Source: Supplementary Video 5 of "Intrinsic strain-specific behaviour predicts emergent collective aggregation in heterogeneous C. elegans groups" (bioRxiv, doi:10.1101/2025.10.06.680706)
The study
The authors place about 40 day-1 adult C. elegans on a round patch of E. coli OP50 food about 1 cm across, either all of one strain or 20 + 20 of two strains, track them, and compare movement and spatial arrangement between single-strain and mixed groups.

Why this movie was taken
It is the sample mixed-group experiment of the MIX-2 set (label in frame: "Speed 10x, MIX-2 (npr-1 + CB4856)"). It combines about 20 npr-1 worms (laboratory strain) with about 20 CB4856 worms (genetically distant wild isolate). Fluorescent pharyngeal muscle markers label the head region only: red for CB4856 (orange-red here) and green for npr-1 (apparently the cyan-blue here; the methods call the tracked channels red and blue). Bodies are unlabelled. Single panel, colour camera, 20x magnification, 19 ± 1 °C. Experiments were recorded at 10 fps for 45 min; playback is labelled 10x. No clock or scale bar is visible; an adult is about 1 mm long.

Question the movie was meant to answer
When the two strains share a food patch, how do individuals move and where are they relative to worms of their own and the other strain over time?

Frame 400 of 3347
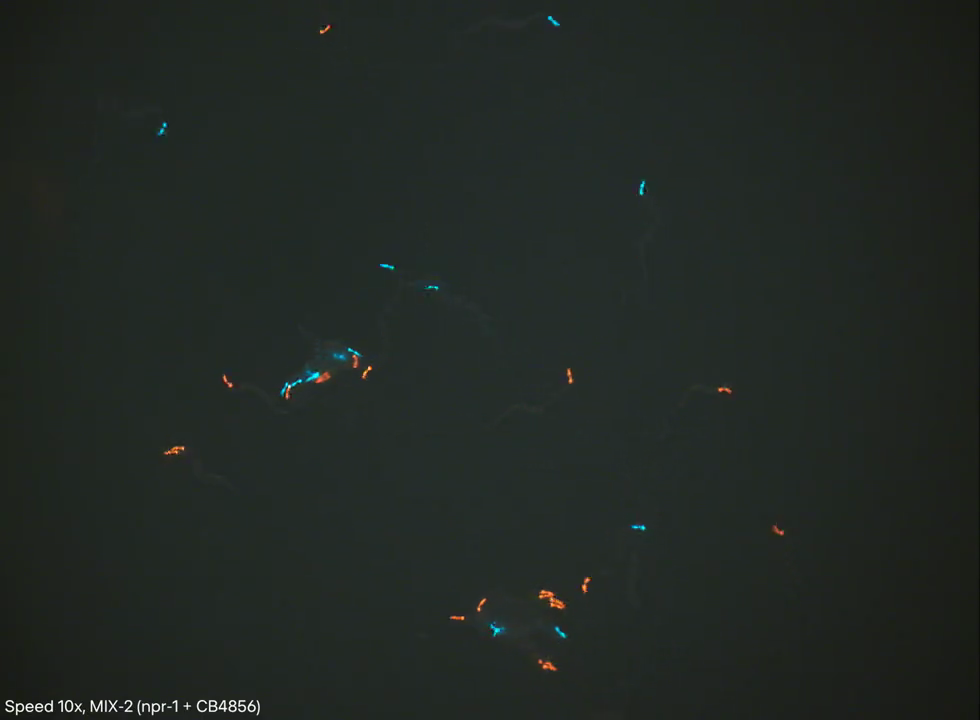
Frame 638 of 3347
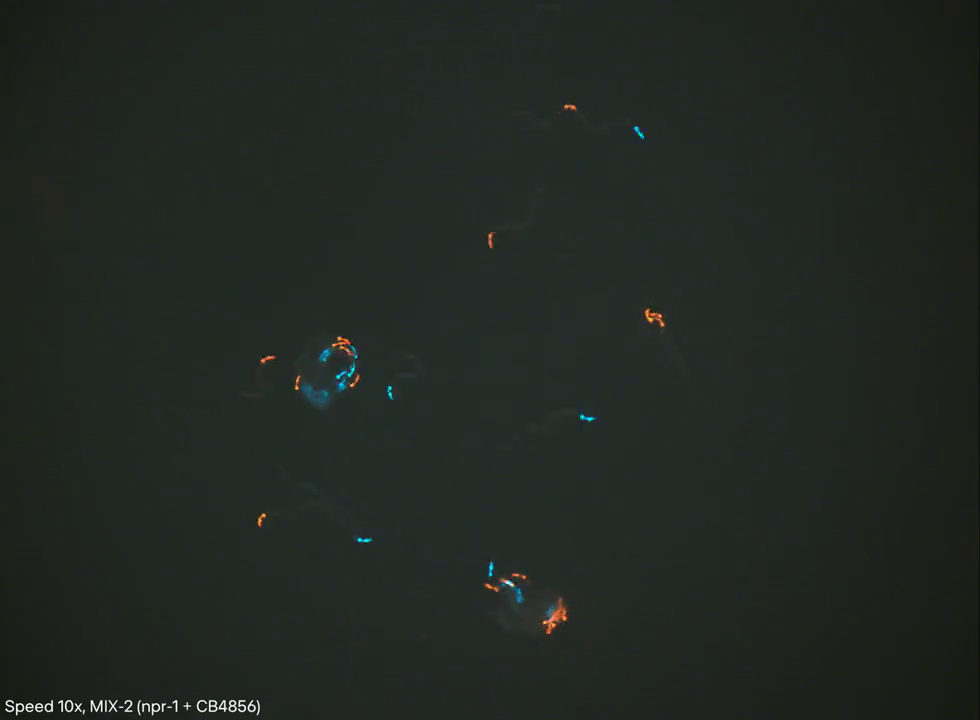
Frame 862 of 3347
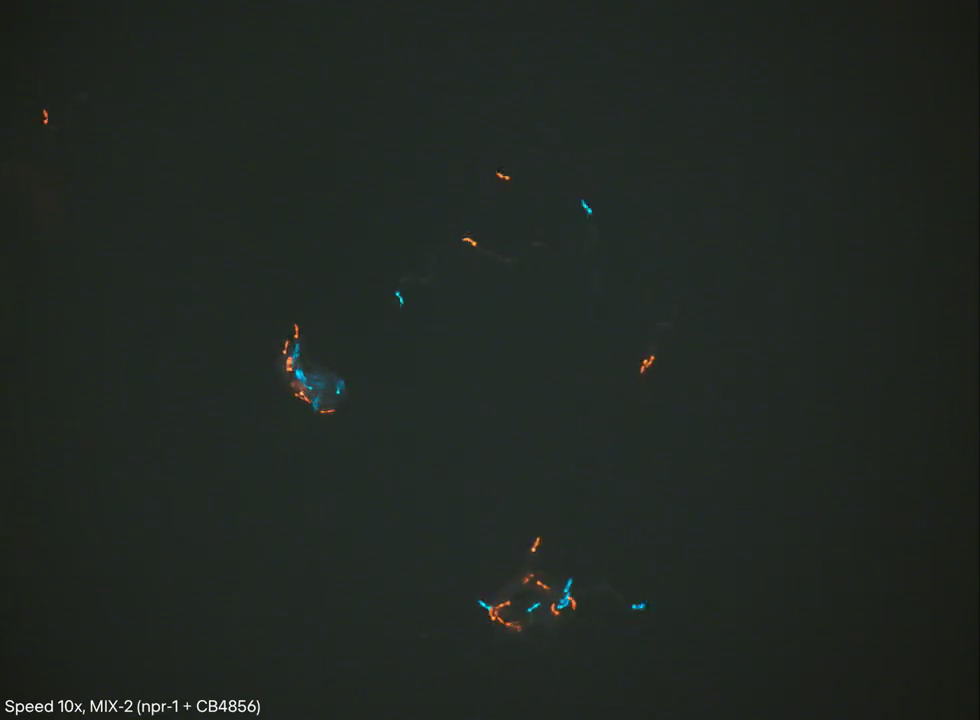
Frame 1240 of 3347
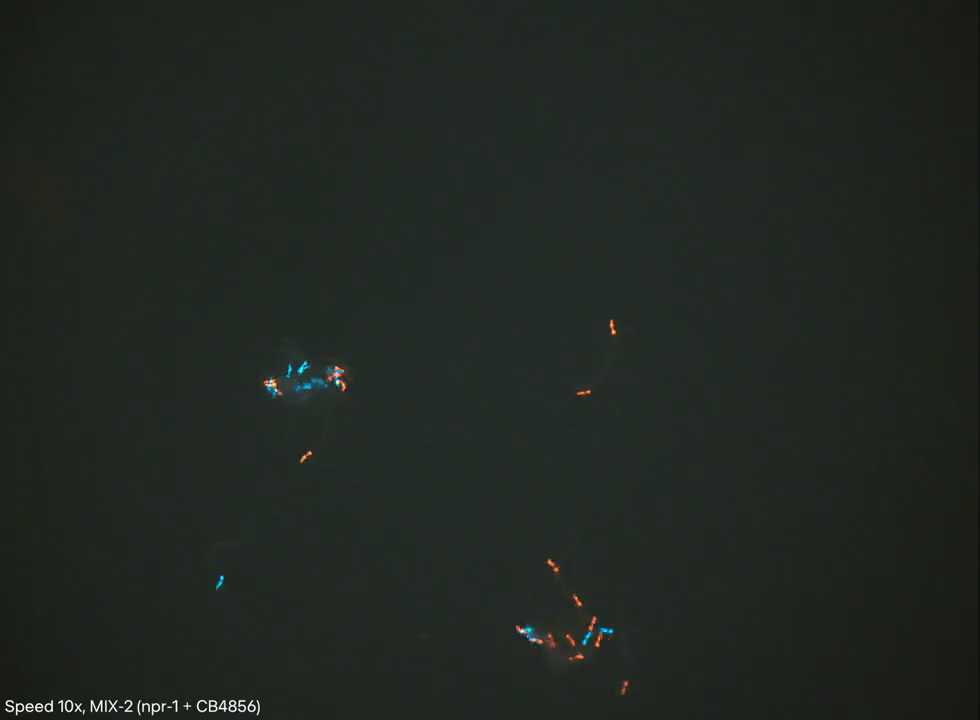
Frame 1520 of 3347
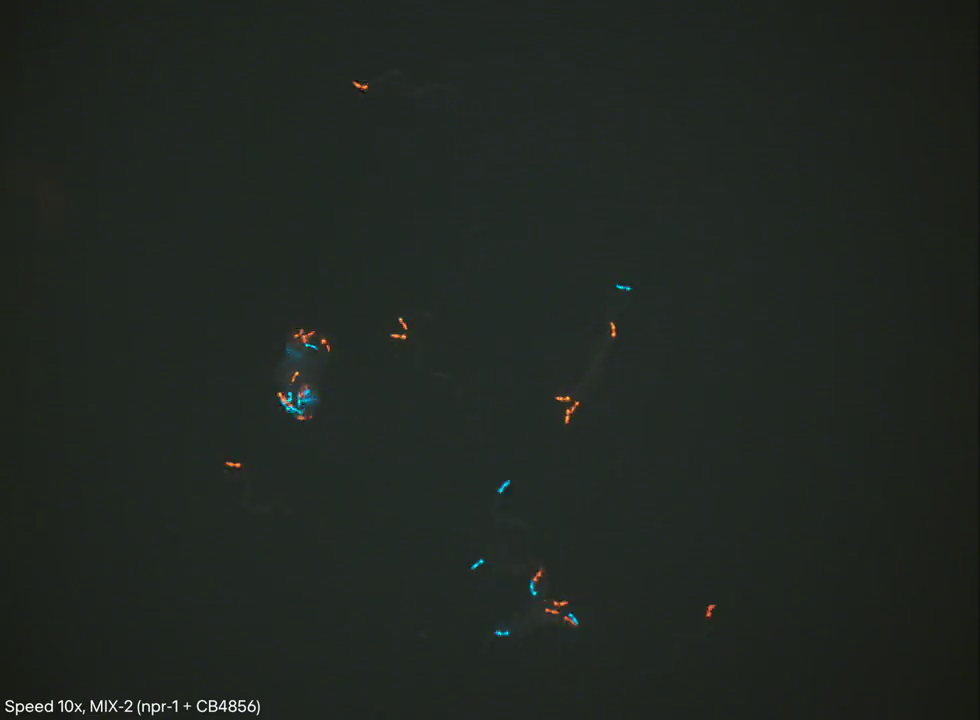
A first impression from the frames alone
Cluster founded by CB4856 turns over to npr-1 only before it dissolves. Seen: CB4856 heads dominate this group at 287-670. It is mixed at 862-1435 and thins at 1520-1530. At 1721-1737 it is a tight npr-1 knot, which then loosens and drifts to the lower edge. Over the same period the larger left crowd keeps many CB4856. Inference: the group size needed for retention may be larger for CB4856 than for npr-1, so a shrinking group loses CB4856 first.

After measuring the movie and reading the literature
Mixed worm cluster ends with one strain only
In one filmed mix of two worm strains, one cluster out of five that started with a wild-isolate majority lost all its wild-isolate worms and was npr-1 only before it broke up; why is untested, and the leaving rates we could measure do not show that wild-isolate worms need a bigger group to stay.

What could not be tested comes first. This is one cluster in one of seven replicates. Leaving rates across replicates and the persistence of groups of fixed size, the tests the idea needs, are out of reach here.

The description itself is right. The lower cluster began as about five CB4856 and two npr-1 worms, held eight or nine CB4856 with three to seven npr-1 for roughly 800 frames, lost its CB4856 between about frames 1250 and 1660, then persisted as about six npr-1 worms and dispersed by about 2000. Frame repeats, cuts and fading were excluded. It is not a rule: of five clusters in this movie that began with a CB4856 majority, one ended npr-1 only, two CB4856 only and two mixed.

The explanation offered was that CB4856 needs a larger group, so a shrinking group loses it first. But CB4856 departure was the shrinkage: npr-1 was about level and then rose. Loss began at 11-13 worms. In this cluster at sizes 4-7, CB4856 left twice in 11 worm-minutes and npr-1 16 times in 24. In single-strain movies CB4856 left groups of 4-7 less than npr-1 under all eight settings, though groups of 8-11 in only four. Groups of about five CB4856 lasted 11-16 minutes.

Evidence on the other side: in the mixed movie as a whole CB4856 did leave small groups more than npr-1 under all eight settings. At sizes 4-7 this came only after frame 2000 and was not significant (p = 0.25), and the strain ratio was larger still in groups of 16 or more.

Whether CB4856 left this cluster faster or was simply not replaced depends on the tracking settings (exits 4-9 against 1-8, entries 2-3 against 1-6), so no mechanism is claimed. CB4856 withdrew from clusters across the arena (0.77 to 0.41; npr-1 0.84 to 0.92), which did not happen in the CB4856-only movie. I infer ordinary turnover in which the weaker aggregator happened to leave one small cluster entirely.

The paper already plots weaker CB4856 clustering (Fig 2c, Supp Fig 2b) and says these aggregates disperse and re-form. Entry, exit and movement of npr-1 clusters are known. New is only this cluster's history. A possible late excess of CB4856 leaving large mixed groups shrinks when matched for edge position and is absent early; it needs the replicates.

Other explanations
1. CB4856 needs a larger group to stay (first reader), about 8%.
FOR: in the mix CB4856 left groups of 4-7 and of 8-11 more than npr-1 in 8 of 8 settings (4-7: 0.30-1.12 against 0.15-0.58 per worm-min).
AGAINST: that excess at 4-7 comes after frame 2000; before it CB4856 14 exits in 35 worm-min, npr-1 24 in 44, and overall p = 0.25. In the lower cluster itself, groups of 4-7: CB4856 2 exits in 11 worm-min, npr-1 16 in 24; 8-11: 5 in 26 against 6 in 17 (much of the npr-1 time is after CB4856 had gone). In single-strain movies CB4856 left groups of 4-7 less than npr-1 in 8 of 8 settings, but groups of 8-11 less in only 4 of 8. In the mix the CB4856:npr-1 ratio was largest at 16+ in 8 of 8 settings, though about 1 at 12-15. CB4856-only groups of median size 5 lasted 11-16 min; a CB4856 group of 3-4 lasted about 6.8 min in this movie.
2. Local food depletion, with strains responding at different times, about 15%. FOR: npr-1 clusters move and disperse with depletion (PMC6522220); this cluster drifted. AGAINST: npr-1 stayed about 5 min after CB4856 had gone. Untested: food is not visible.
3. CB4856 avoids npr-1, about 6%. AGAINST: 5-9 CB4856 stayed in the npr-1-rich left cluster; the source finds no identity effect on speed. FOR: the late fall in clustered CB4856 happens only in the mix.
4. Occlusion or colour loss, about 2%. AGAINST: red signal constant, departures seen.
5. Other or mixed causes, about 4%.

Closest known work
Nearest: the source preprint 10.1101/2025.10.06.680706 (opened). Same: this movie, CB4856 the weaker aggregator, mixed aggregates that disperse and re-form. New here: only the composition history of one cluster and size-specific leaving rates from single movies.
PMC6522220, Ding et al. 2019 (opened, passages). Same: npr-1 worms enter and leave clusters; clusters move and disperse, apparently with food depletion. Differs: npr-1 and N2; no strain-specific loss from a mixed cluster in the passages read.
PMC3527333 (opened, passages). Same: CB4856 aggregates, with loci beyond npr-1. Differs: single-strain two-hour assay; there CB4856 aggregated more than N2 carrying its npr-1 allele, so the ranking depends on conditions.
PMC7202895 and PMC10940270 (listed, not opened): swarming and oxygen; mixed-species aggregation.

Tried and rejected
The first tracker (50/80 px radius, strict exit rule) found 2 CB4856 exits where about 8 worms left, so failed its positive control. With 110 px it found 9 exits and 2 entries for a net loss of about 8; other settings gave 4-8 exits and so miss some.
My own earlier reading, that CB4856 left no faster and was only not replaced, was dropped: it holds with short dwell but not with long dwell, where npr-1 had 1-3 exits and 1-3 entries against 4-8 and 2 for CB4856.
The single-strain gap at size 4-7 (153 in 362 against 106 in 193 worm-min, p = 0.04, uncorrected, worms not independent) shows no excess of CB4856 leaving; it is not claimed as a strain difference.
Clusters in the N2 + npr-1 movie ended either way (several npr-1 only, several N2 only), so single endings carry little weight.

